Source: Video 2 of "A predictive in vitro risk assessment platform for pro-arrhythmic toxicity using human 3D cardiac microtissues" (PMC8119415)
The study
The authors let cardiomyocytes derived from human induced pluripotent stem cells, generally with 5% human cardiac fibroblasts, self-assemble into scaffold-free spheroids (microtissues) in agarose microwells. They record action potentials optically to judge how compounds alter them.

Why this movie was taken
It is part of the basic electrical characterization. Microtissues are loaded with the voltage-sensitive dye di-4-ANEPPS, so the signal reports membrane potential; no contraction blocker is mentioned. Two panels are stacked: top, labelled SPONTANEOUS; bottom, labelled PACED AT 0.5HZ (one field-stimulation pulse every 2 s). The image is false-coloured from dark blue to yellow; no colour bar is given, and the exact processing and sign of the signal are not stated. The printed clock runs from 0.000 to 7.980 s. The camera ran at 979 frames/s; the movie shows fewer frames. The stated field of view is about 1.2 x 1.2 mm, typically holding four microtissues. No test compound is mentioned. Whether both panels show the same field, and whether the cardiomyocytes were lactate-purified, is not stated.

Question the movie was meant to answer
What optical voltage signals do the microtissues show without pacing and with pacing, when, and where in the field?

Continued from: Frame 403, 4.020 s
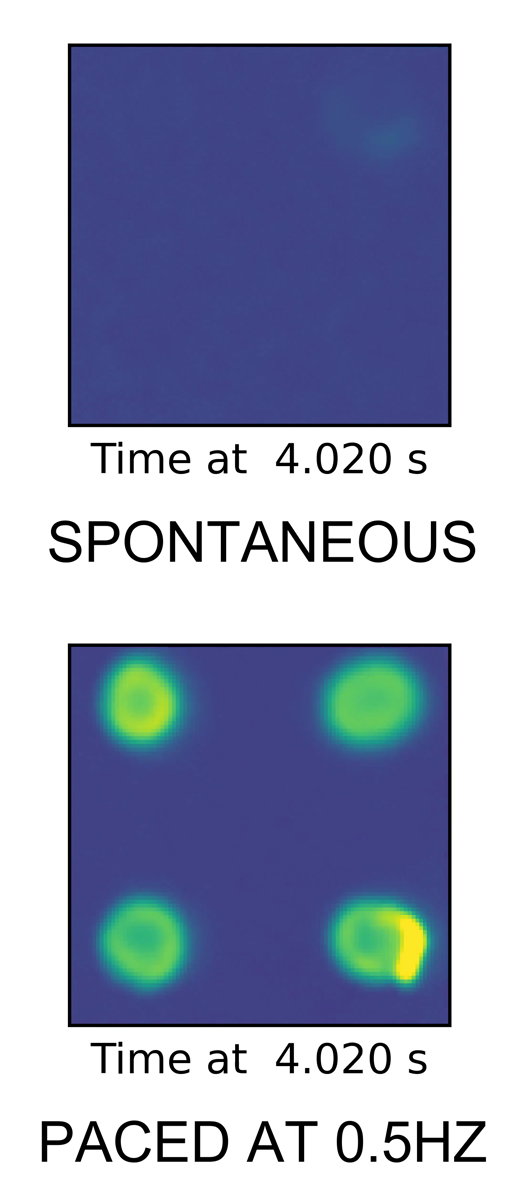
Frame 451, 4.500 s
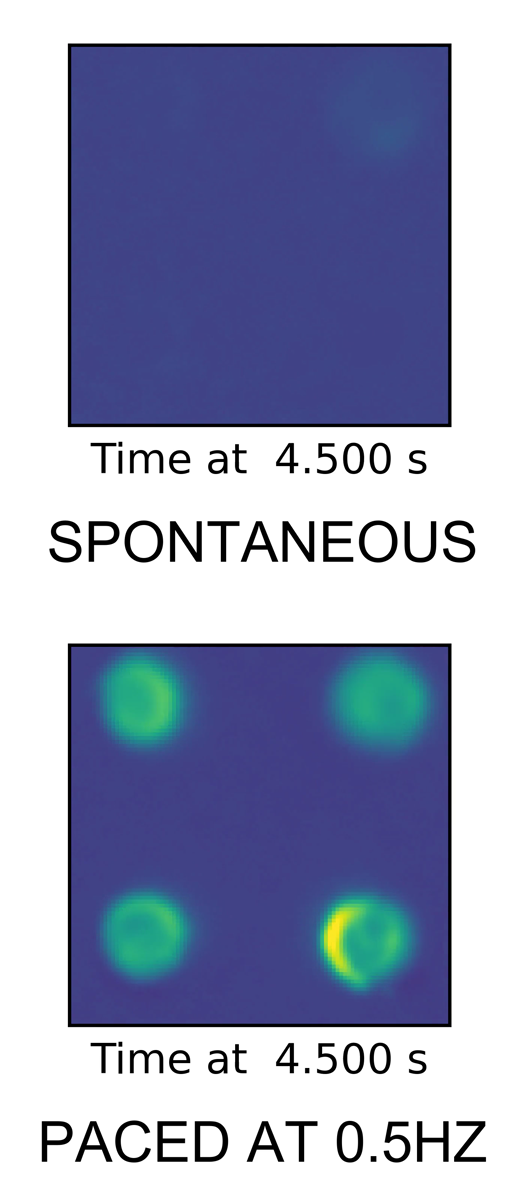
The paced microtissues pass from plateau into gradual repolarization for a third time, while contraction follows excitation. Their interiors change little until about 4.18 s, then dim smoothly but stay well above background at 4.500 s. This fits L-type calcium current waning as potassium currents gain ground. The tissue above the crescent-bearing one and the diagonal one have again fallen furthest, each to about three-quarters of its peak.

The crescent-bearing tissue's outer crescent still dominates at 4.18 s, its two edges match near 4.24 s, and a strong opposite crescent stands by 4.34 s as it shifts toward its neighbour. The movement begins by about 0.15 s after the upstroke, is half done by about 0.3 s and is about four-fifths done by 0.5 s, as expected if calcium release drives shortening during the plateau. The diagonal and neighbouring tissues also redistribute their rim signal to one side, so the one-sided signal I noted in the diagonal tissue at 0.54 s was probably contraction rather than slower repolarization.

The spontaneous corner tissue's arc weakens without an upstroke while its interior stays very slightly raised, extending its pause to about 2.9 s.

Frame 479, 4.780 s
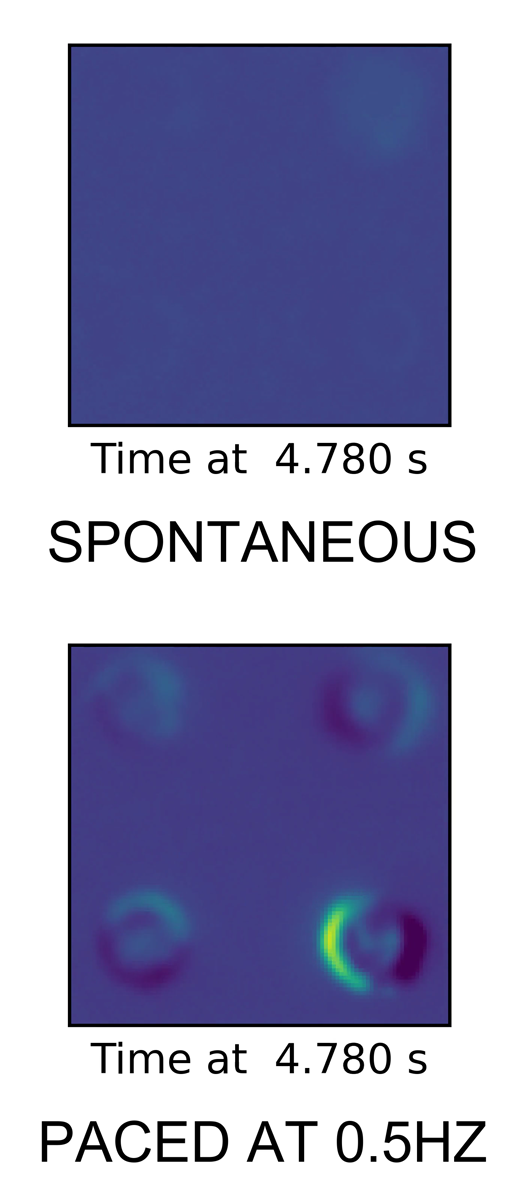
The paced microtissues complete their third repolarization, each ending with a rapid fall that fits hERG and other potassium currents overtaking waning L-type calcium current. The one above the crescent-bearing tissue drops first, mostly between 4.56 and 4.68 s; the crescent's neighbour follows, then the crescent-bearing tissue slightly later, a small difference I had not separated before. The diagonal tissue still keeps about half its signal at 4.68 s and loses most of the rest by 4.78 s. With no tissue bridge between them, this repeated order again points to intrinsic differences in repolarizing balance. Each tissue is also half repolarized a further 10–20 ms sooner than in the second beat, so the shortening continues.

Contraction outlasts the action potential: as the crescent-bearing interior darkens, its inner crescent persists and its outer edge falls below background. Repolarization is probably unmasking an existing displacement rather than starting a new movement.

The spontaneous corner tissue stays faint, its arc blending into a more even disc without an upstroke, so its pause reaches about 3.2 s. A slow pacemaker depolarization is possible, but the change is too small to separate from settling relaxation.

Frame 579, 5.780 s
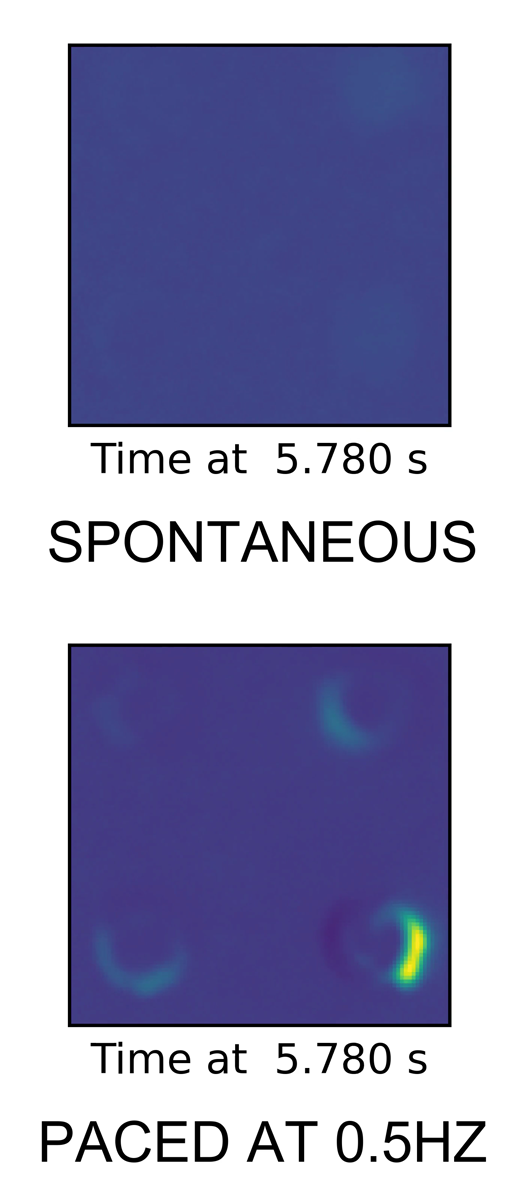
The paced microtissues relax mechanically after their third action potential while their membranes rest, with no extra beat before the next pulse. In the crescent-bearing tissue, the inner crescent persists through 4.96 s, both edges are bright at 5.12 s, and the outer one dominates by 5.28 s. Most recoil thus falls about 0.9–1.4 s after the upstroke, with only a slow tail afterward. Probably SERCA and sodium-calcium exchange lower cytosolic calcium, releasing myofilaments so that elastic recoil restores shape. Its neighbour and the tissue above also swap bright edges, each along its own axis, as expected for separate contractions; the diagonal one barely shifts.

The spontaneous corner tissue has now gone about 4.2 s without an upstroke. Its interior creeps up until about 5.2 s, to roughly 5% of its action-potential signal, then levels off while its lower rim dims. Unlike the ramp before its beat, this rise does not accelerate; a subthreshold depolarization is possible, but movement or drift would also fit. The tissue beneath it again develops a very faint, even disc from about 4.8 to 5.8 s, weaker than before and without an upstroke. The repeat hints at slow subthreshold oscillation, although baseline drift or slow movement is equally plausible.

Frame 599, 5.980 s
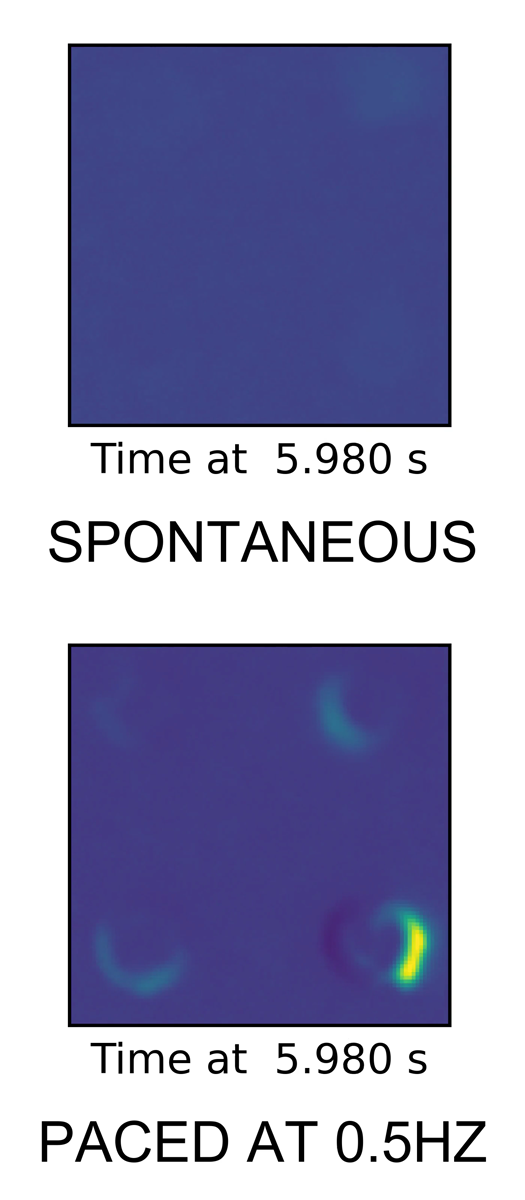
The paced microtissues are in electrical and mechanical diastole: their interiors stay at background and their edge signals hold nearly steady for 0.2 s, up to the expected pulse. Potassium conductance probably holds the cardiomyocytes near a stable resting potential, while calcium clearance has lowered tension enough that no further recoil is visible.

The tissue above the crescent-bearing one keeps an unchanging inner rim. I called this rim incomplete relaxation at 4.000 s, but its steadiness now better fits a settled position offset from the reference image. Contraction during the reference period, or slow drift, could create that offset.

The spontaneous corner tissue extends its pause to about 4.4 s. Its faint disc neither grows nor accelerates, and the one beneath it has begun to fade again, losing about half its small signal since 5.8 s. Neither shows the accelerating ramp that preceded the corner tissue's beat. Slow or irregular automaticity is likely, but one clear beat cannot define its rate.

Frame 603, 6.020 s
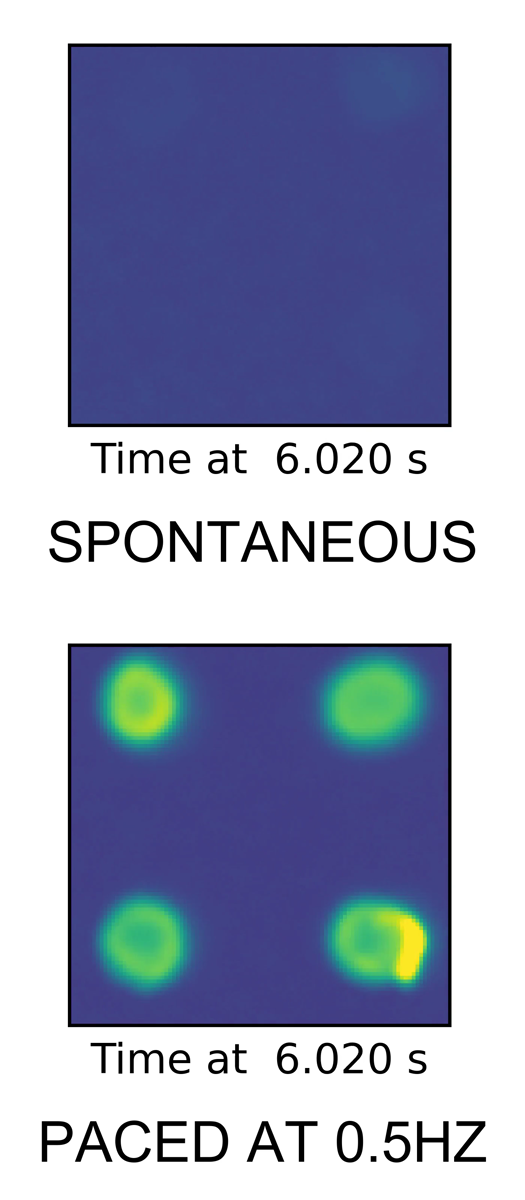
The paced microtissues fire a fourth action potential, 2.0 s after the third, so each expected pulse still captures all four. By 6.000 s every interior has risen from rest. The diagonal tissue is already near its peak, while the one above the crescent-bearing tissue is again caught with its outer side leading a weak centre. By 6.020 s that ball is almost evenly depolarized, and both lower tissues have gained moderately.

Each beat is sampled at nearly the same phase of the pacing cycle, so this repeated half-finished upstroke suggests that the delay from pulse to sodium-driven firing varies little, probably by only milliseconds. Stable threshold and coupling would explain that. The lagging tissue spans about 0.3 mm, so gap-junction conduction could easily finish within 20 ms, although direct field activation remains possible.

The spontaneous corner tissue still shows no upstroke. With no response there at the time of the paced beat, its pause is about 4.4 s.

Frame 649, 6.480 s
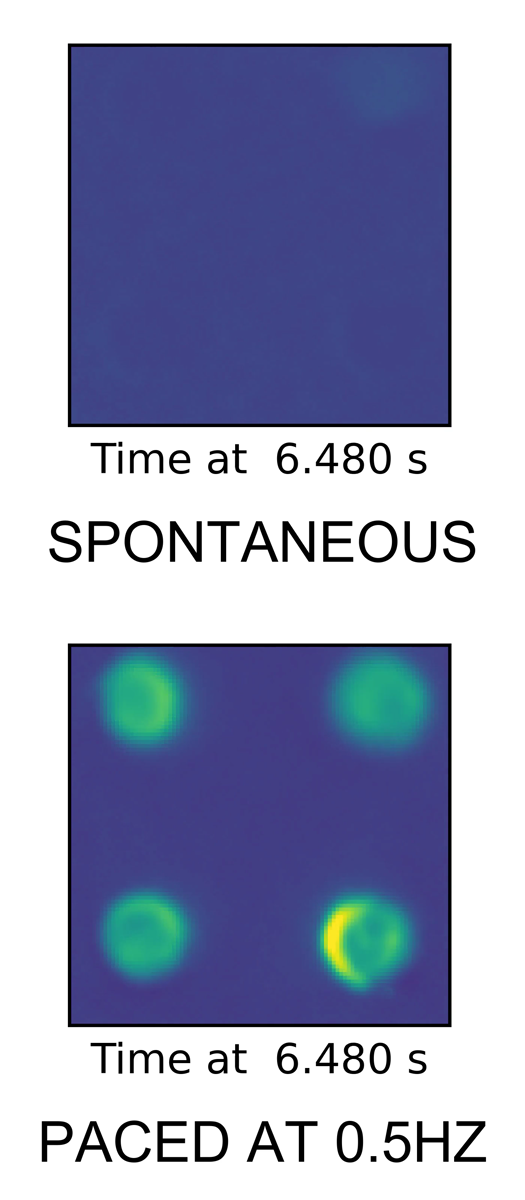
The paced microtissues pass through plateau into early repolarization for a fourth time, and calcium-driven contraction follows on the same schedule. Their interiors hold nearly steady until about 6.16 s, then decline slowly. The tissue above the crescent-bearing one and the diagonal one again fall furthest, to about three-quarters, probably because their calcium current wanes sooner or their potassium currents are stronger at this stage.

The crescent-bearing tissue keeps its outer crescent through 6.10 s, thins it by 6.16 s, shows two moderate rims at 6.24 s and has a strong inner crescent by 6.32 s. Its shift is half done by about 6.3 s and about four-fifths done now, so shortening takes roughly 0.4 s, while recoil after the third beat took about 0.5 s. Slightly faster shortening than relaxation fits rapid calcium release followed by slower clearance by SERCA and sodium-calcium exchange. Since two bright rims also appear midway through this shift, they may simply mark an intermediate position, which weakens my earlier shape-change reading.

The spontaneous corner tissue stays faint without an upstroke, extending its pause to about 4.9 s.

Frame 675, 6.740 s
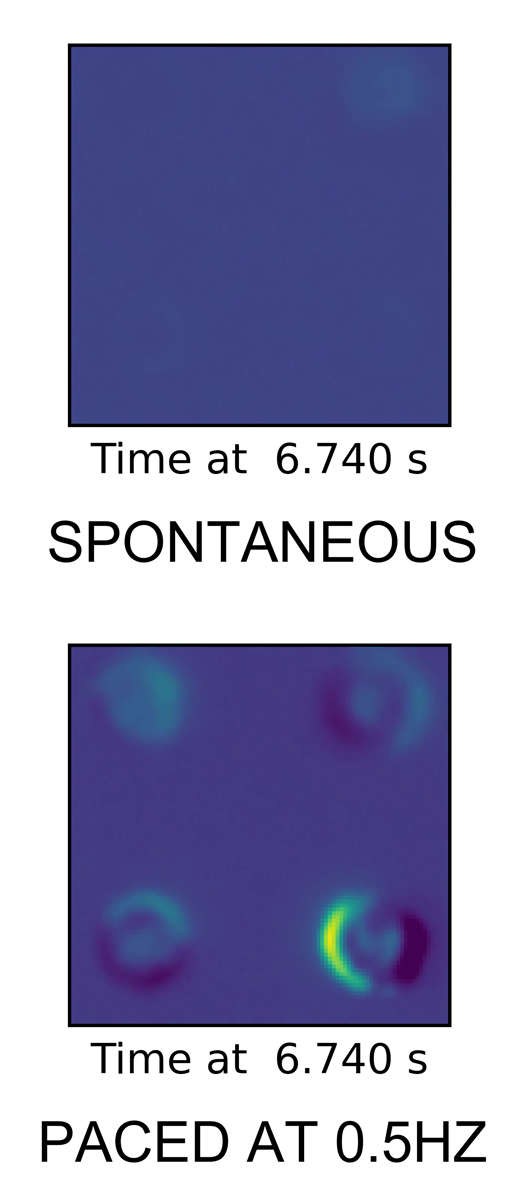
The paced microtissues enter the fast phase of their fourth repolarization, probably as hERG and other potassium currents overtake fading L-type calcium current. The tissue above the crescent-bearing one is half repolarized first, at about 6.58 s, then the crescent's neighbour at 6.63 s, the crescent-bearing interior at 6.64 s and the diagonal one at 6.68 s, which still has some signal at 6.74 s. Measured to 80% recovery, action potentials last roughly 0.65–0.74 s. The same order has held over four beats with no long–short alternation, which argues against calcium or channel recovery failing between pulses. Instead, every tissue shortens a little on each beat, by about 45–60 ms in total since the first. Rate adaptation is a likely cause if pacing had only recently begun, perhaps through building potassium current or reduced calcium current, but warming or dye effects are not excluded.

The crescent-bearing tissue stays contracted: its inner crescent keeps its place while its outer margin falls below background. That darkening begins by 6.52 s, before the interior's sharp drop, so slight further shortening may add to the unmasking I proposed at 4.780 s.

The spontaneous corner tissue stays faint, about 5.1 s after its only clear upstroke.

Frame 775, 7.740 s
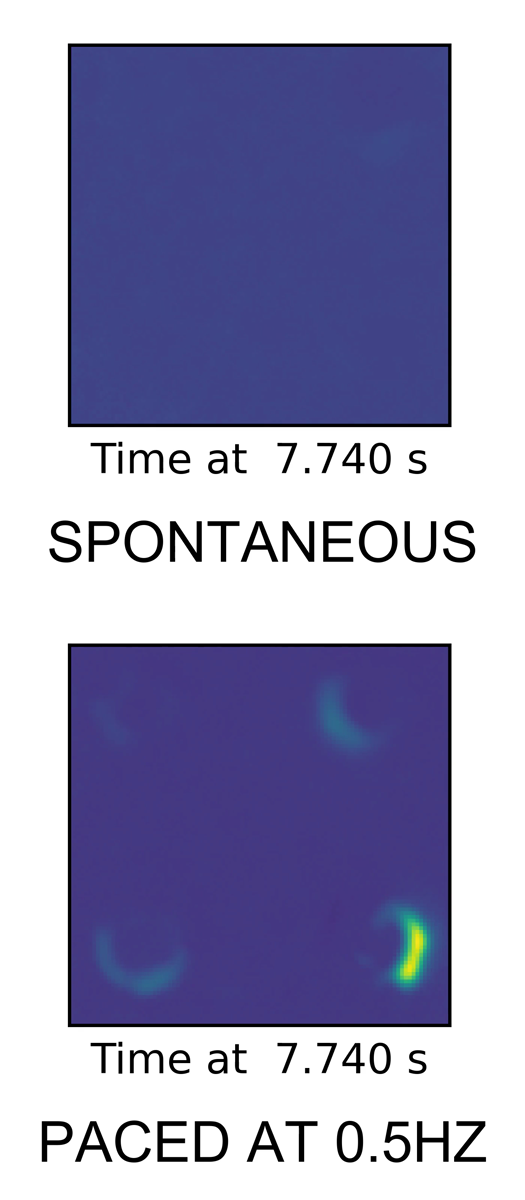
The paced microtissues complete their fourth repolarization and then recoil, with no extra beat by 7.740 s. The diagonal tissue is again last, losing its whole-ball signal by about 6.8 s. The crescent-bearing tissue is still mostly contracted at 6.92 s; both edges are bright at 7.08 s, the outer dominates by 7.24 s, and little changes after 7.56 s. This repeats the third beat's timing, so calcium clearance by SERCA and sodium-calcium exchange probably runs at a steady pace from beat to beat, even though the action potential has shortened. Its neighbour and the tissue above reverse their edges over the same period. Faint interior patches in the crescent-bearing tissue persist at 6.92 s and vanish as it recoils, so they are probably displaced tissue texture rather than late-repolarizing cells.

The spontaneous corner tissue's faint disc fades to background by about 7.4 s without an upstroke. It never accelerated like the ramp before the beat, so drift, slow settling or a subthreshold depolarization that subsided all fit. A weak streak at its lower edge at 7.740 s is too small to call activity. Its pause is now about 6.1 s.

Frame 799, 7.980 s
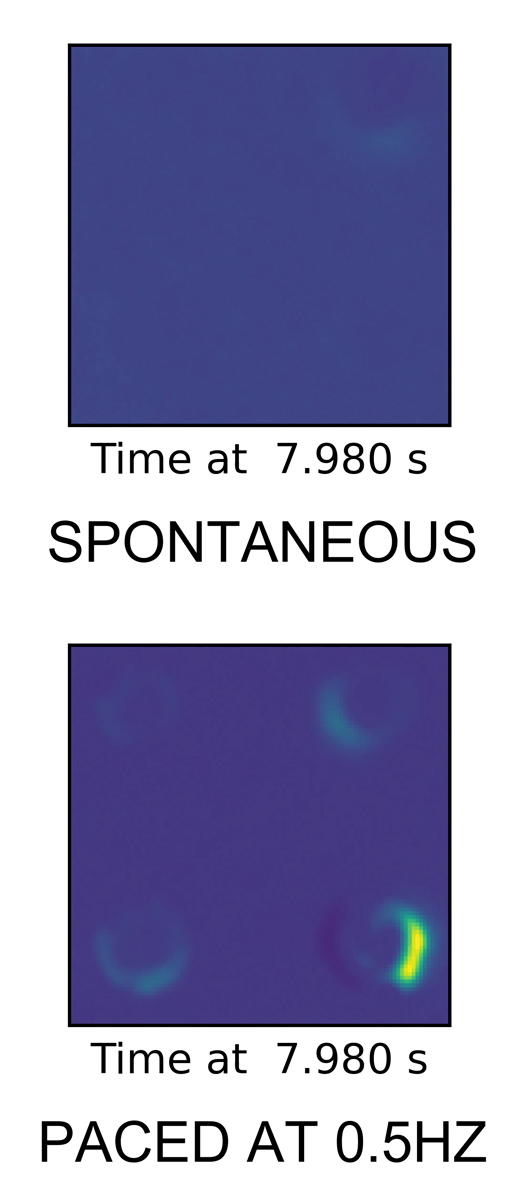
The paced microtissues stay at rest through the end of the movie, just before a fifth pulse would be due at about 8.0 s. Their interiors remain at background and their rims hold position. The dark inner margin of the crescent-bearing tissue only wavers, so there is no new contraction or recoil. Across the record, each of the four expected pulses gave one action potential in every tissue, with no extra beats, consistent with stable sodium-driven excitation and recovered excitability between pulses, although duration kept shortening slightly.

The spontaneous corner tissue ends without a second upstroke, about 6.4 s after its only clear one. From about 7.78 s its lower edge forms a faint arc while its interior dips slightly below background, so the streak I dismissed at 7.740 s was the start of a small, sustained change. A brighter edge with a darker interior fits slow displacement or baseline drift better than pacemaker depolarization, although slight hyperpolarization cannot be excluded. A similar arc appeared before the whole-ball ramp that led to its beat, but no interior rise follows before the record ends. Automaticity here is sparse, and its rate remains undefined.

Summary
Each microtissue is a ball of coupled human cardiomyocytes, and di-4-ANEPPS reports its membrane potential. In the paced panel, four separate microtissues fire near-synchronous action potentials at about 0, 2, 4 and 6 s, with no extra beats. Their upstrokes finish within tens of milliseconds. A plateau and slow decline follow, then a faster fall that returns interiors to background about 0.7–0.9 s after the upstroke. Sodium current, L-type calcium current and then hERG and other potassium currents probably drive these phases. The action potential shortens slightly on each beat, by about 45–60 ms at half repolarization from first to fourth.

Contraction also appears. The crescent-bearing tissue shifts toward its neighbour mainly from about 0.15 to 0.55 s after excitation and recoils mostly between 0.9 and 1.4 s, probably as calcium is released and then cleared.

In the spontaneous panel, only the corner microtissue clearly fires. Its whole ball brightens slowly from about 1.0 s, probably a pacemaker ramp, then fires within about 20 ms at 1.60 s; most of its signal is gone by 2.28 s. It gives no second upstroke through 7.98 s. The tissue beneath it shows faint, slow rises around 3.0–4.0 s and again around 4.8–6.1 s, of at most about 4% of the corner tissue's action-potential signal.

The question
Mostly answered. With pacing, all four microtissues depolarize every 2 s, consistent with one-to-one capture, although no stimulus marker is shown. Frames at 0.000, 2.000, 4.000 and 6.000 s show the beats; 1.980, 3.980, 5.980 and 7.980 s show electrical rest.

Without pacing, one corner microtissue produces one clear action potential (1.620 and 2.000 s), and the movie shows no propagation to other tissues. One beat cannot define a rate. Very faint signals place three other tissues at the remaining positions, without a clear beat.

Edge signals, such as the crescent persisting at 5.980 s, mainly reflect position or movement, so whole-interior changes are the better voltage evidence. Absolute voltages are not measurable here, and durations are reliable only as relative optical values sampled every 20 ms.

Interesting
Repolarization order repeats over all four beats: the tissue above the crescent-bearing one falls first, then the crescent's neighbour, the crescent-bearing tissue and the diagonal one. The order and the beat-to-beat shortening are clear; intrinsic differences in calcium and potassium currents, and adaptation to pacing, are likely but untested causes. Motion-corrected recordings with blebbistatin, longer trains begun from rest, then graded hERG or L-type calcium block, could test both, and whether the late tissue is also the most drug-sensitive.

The early-repolarizing tissue activates outer side first at every upstroke, and both lower tissues lead on the side facing the same way. The spontaneous upstroke, in contrast, appears everywhere in the ball within one 20 ms step. This favours a field-imposed direction, but local excitability or gap-junction conduction could contribute. Using the full 979 frames/s, reversing field polarity, rotating the tissue and blocking gap junctions would separate them.

The spontaneous tissue ramps and fires once, then gives no second beat for about 6.4 s; its later interior rise stays near 5% of the action-potential signal and subsides. Its automaticity may be weak or irregular, perhaps from low If or stronger IK1; in other hiPSC cardiomyocytes, raising IK1 makes most cells quiescent [PMC10105952]. I am confident of the pause but not its cause. Longer recordings with ivabradine, isoproterenol and calcium imaging, plus matched cell composition, could test this.

